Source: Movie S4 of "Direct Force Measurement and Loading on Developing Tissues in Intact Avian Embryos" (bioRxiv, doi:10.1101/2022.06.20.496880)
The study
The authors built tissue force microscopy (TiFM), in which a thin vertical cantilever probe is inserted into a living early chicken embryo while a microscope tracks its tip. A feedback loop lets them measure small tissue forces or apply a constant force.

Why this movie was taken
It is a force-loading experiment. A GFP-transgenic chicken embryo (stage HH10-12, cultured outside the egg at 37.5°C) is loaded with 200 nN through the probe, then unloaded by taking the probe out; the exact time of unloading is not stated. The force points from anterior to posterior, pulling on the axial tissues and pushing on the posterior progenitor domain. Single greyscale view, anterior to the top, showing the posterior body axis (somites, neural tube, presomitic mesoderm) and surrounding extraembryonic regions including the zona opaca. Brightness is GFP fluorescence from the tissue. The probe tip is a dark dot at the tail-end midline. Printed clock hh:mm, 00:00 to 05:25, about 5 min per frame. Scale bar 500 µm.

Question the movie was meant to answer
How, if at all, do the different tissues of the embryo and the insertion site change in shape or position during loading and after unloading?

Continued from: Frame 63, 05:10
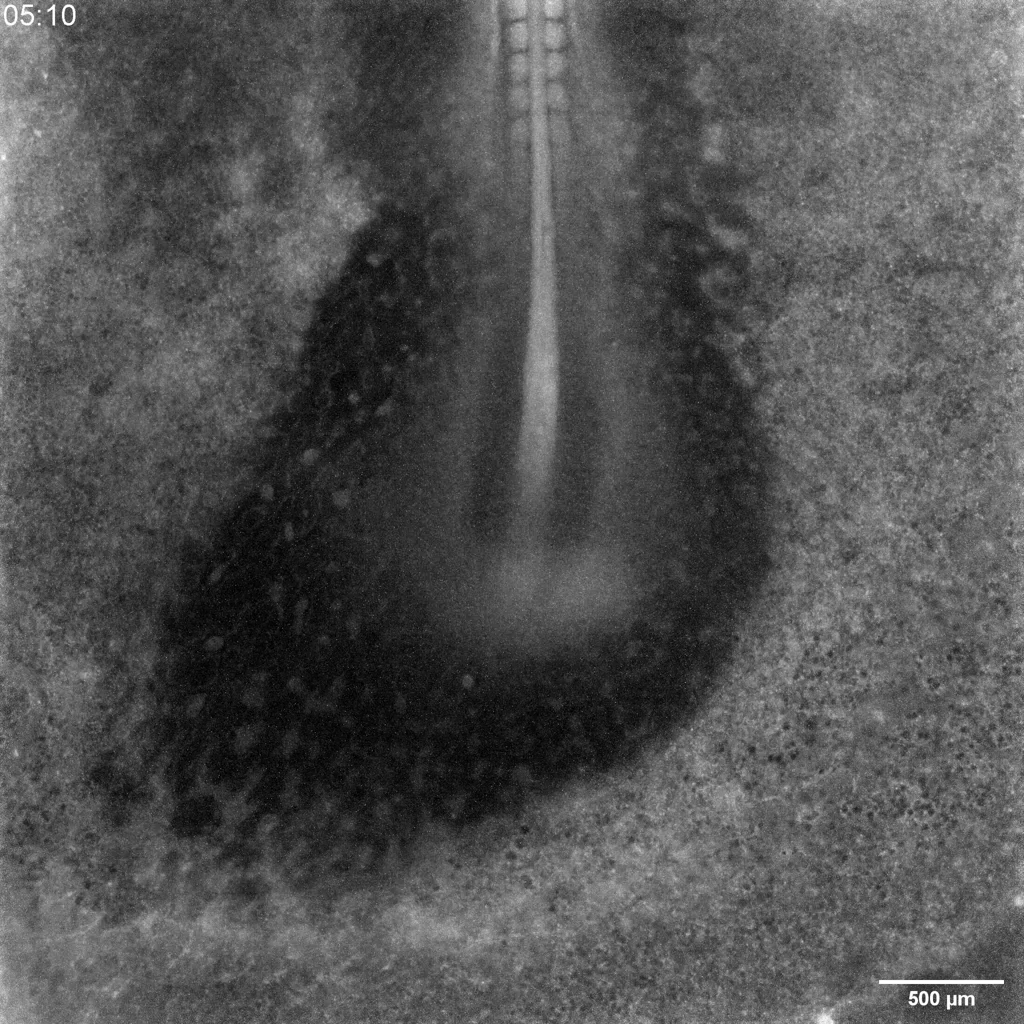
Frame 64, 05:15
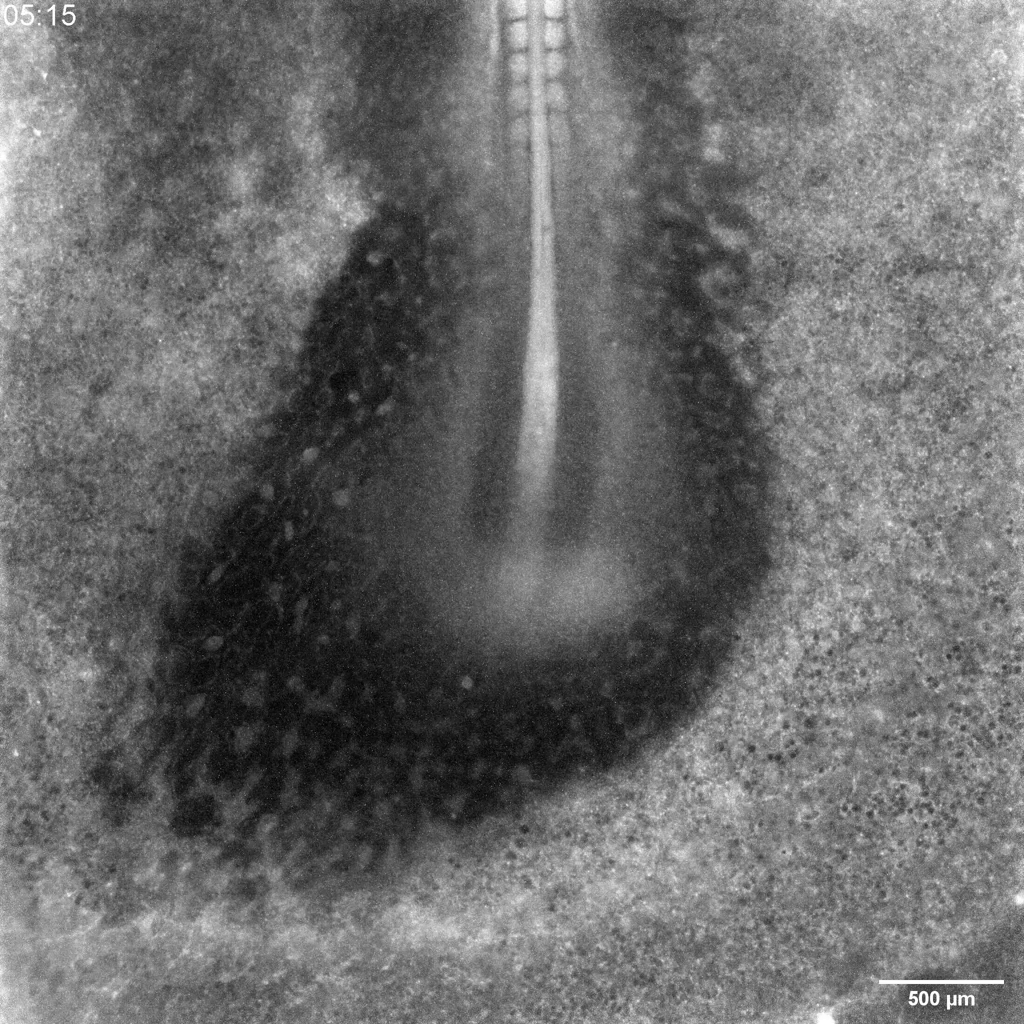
The unloaded embryo again holds its shape. The somites, the spot and rear end of the neural tissue, and the area opaca border stay in place to within about 5-10 µm. Growth at the recent 0.8 µm/min would add only about 4 µm, so this interval cannot show whether elongation continues, but it leaves little room for elastic return. About two and a half hours after probe withdrawal, the residual deformation still fits viscous remodelling plus growth.

The strip between neural tissue and the progenitor region remains continuous, so the former insertion site can hold under the embryo's own forces, with no further visible thickening over these 5 min. The speck and the pellucida cell clusters keep their spacing, which shows no local flow or release of tension there.

The tail end and clusters look brighter, but the whole field brightens with them, reversing the dimming at 05:10 and supporting its reading as an imaging effect. The newest somite boundary is faint but detectable on both sides of the neural tube.

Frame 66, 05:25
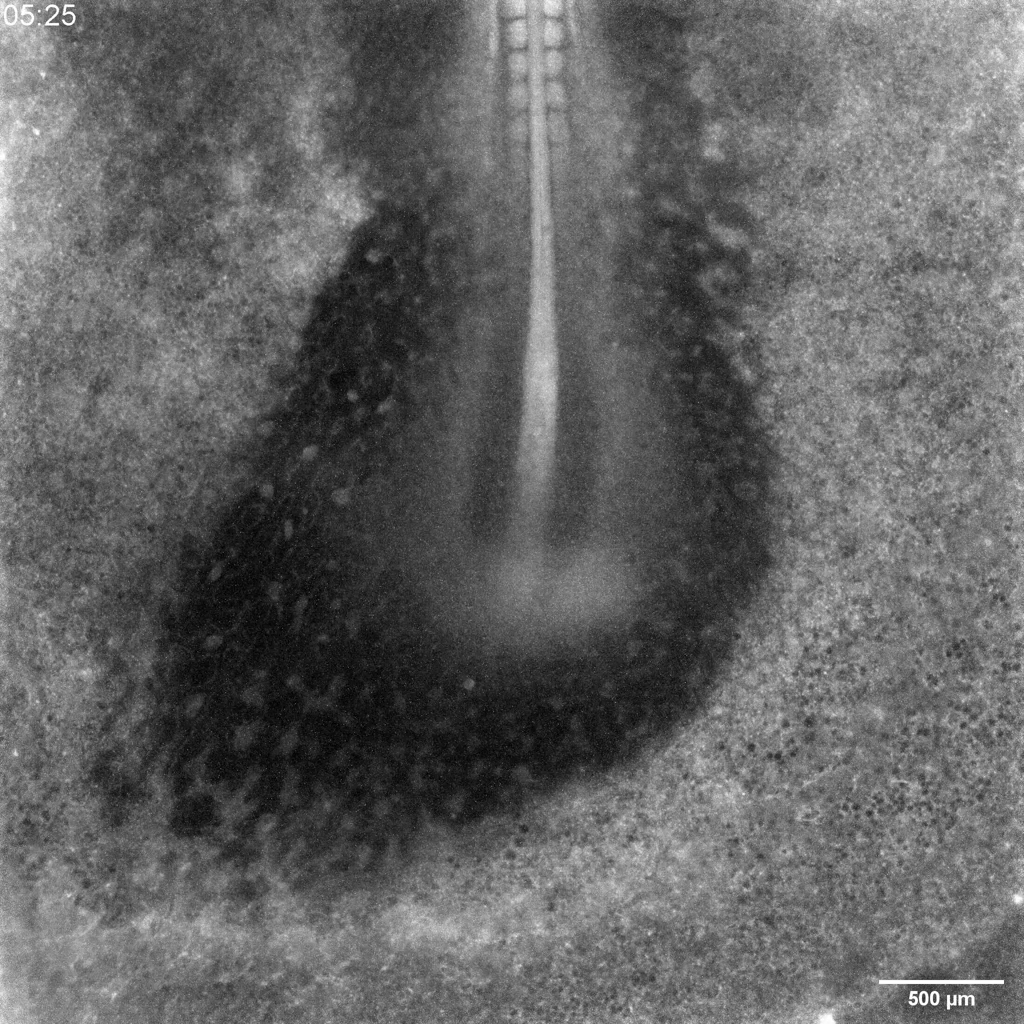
The unloaded embryo ends the recording in a stable shape. The somites, the spot and rear end of the neural tissue, and the area opaca border all hold position to within about 5-10 µm over these 10 min. Elongation at the recent 0.8 µm/min would add only about 8 µm, so growth may continue unseen. The dragged neural spot has not returned more than two and a half hours after probe withdrawal, so this part of the deformation has persisted, as expected if cells remodelled their contacts under load while the axis grew.

The strip between neural tissue and the progenitor region is still dimmer than the neural tube but continuous: the insertion site has closed and holds, though full repair of its thickness is not shown. The speck in the pellucida shifts about 10 µm sideways while its neighbours stay put, again suggesting a loosely attached cell or cluster. The newest somite boundary is visible on both sides, though fainter than the one ahead of it, so segmentation has continued to the end. Slight dimming across the whole field says nothing about GFP or cell number.

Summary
Known from other work: progenitors near the tail end feed cells into the neural tube, notochord and PSM, while somites separate from the front of the PSM. The 200 nN load adds to this posterior movement. The probe moved about 80 µm tailward by 00:25, then crept at about 2 µm/min, roughly twice the later unloaded rate. Somites and a spot in the neural tube barely moved, so strain or slippage was concentrated just ahead of the probe. The neural groove narrowed to a slit by 01:30.

From about 01:45 the tissue yielded in steps, and by 02:30-02:40 the probe moved far faster than growth allows. A slit opened ahead of it, and the neural spot was dragged about 100 µm tailward between 02:20 and 02:45. By 02:45 the probe had returned about 140 µm, and it was gone by 02:50. The slit closed, leaving a dim continuous strip that later brightened at its front.

The neural spot and the pellucida behind the tail end then stayed near their new positions to 05:25. Somites drifted forward, consistent with slow elongation of about 0.8-1 µm/min, and somite boundaries kept appearing.

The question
The movie answers this partly. Under load, the axis ahead of the probe lengthened, the neural tissue narrowed and was finally pulled tailward, and the insertion site became a slit (00:00, 01:30, 02:30, 02:40). Somites kept their form. Posterior pellucida cells shifted back by tens of micrometres, much less than the probe. Unloading gave slit closure and a local return near the wound (02:40-03:15), but no visible rebound of the neural spot or pellucida, then a lasting shape (04:20, 05:25). The area opaca first closed in beside the PSM, more on one side, and then moved outward, starting before unloading. The response therefore looks largely viscous or plastic, with local yielding and a limited elastic part. The bright block at the tail end is probably light from the probe holder, so progenitor movement, compression and recoil cannot be read from it. Without an unloaded control in this recording, growth cannot be separated from load-induced remodelling. Nor can this view show tissue depth or cellular repair.

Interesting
1. Yielding came in bursts under nominally constant force, and only the last one clearly dragged the neural tube, which did not spring back (02:20-02:45, 05:25). Cell contacts or matrix may fail near the probe and pass strain forward to neural tissue that then remodels. The burst and lasting shift are clear; the cause is a guess. Record force and tip position alongside labelled membranes and fibronectin, at several loads.

2. The area opaca borders beside the PSM moved inward on both sides early on, then outward, one side reversing before 01:30 and the other around 01:45-02:00, well before unloading (00:00, 01:30, 02:30, 05:25). There was no jump at withdrawal, so normal reshaping of the extraembryonic sheet is at least as likely as load-borne tension. Confidence in the timing is high, in the cause low. Compare with sham-inserted embryos, or cut the sheet and measure recoil.

3. The neural groove and neural tissue narrowed as the axis was pulled and did not reopen after unloading (00:00, 01:30, 03:15). Axial stretch might assist closure, since pulled embryos have narrower neural tissue (PMC11466625), but normal folding is at least as likely, so confidence is low. Compare closure rates in loaded, sham and reverse-loaded embryos using optical sections.

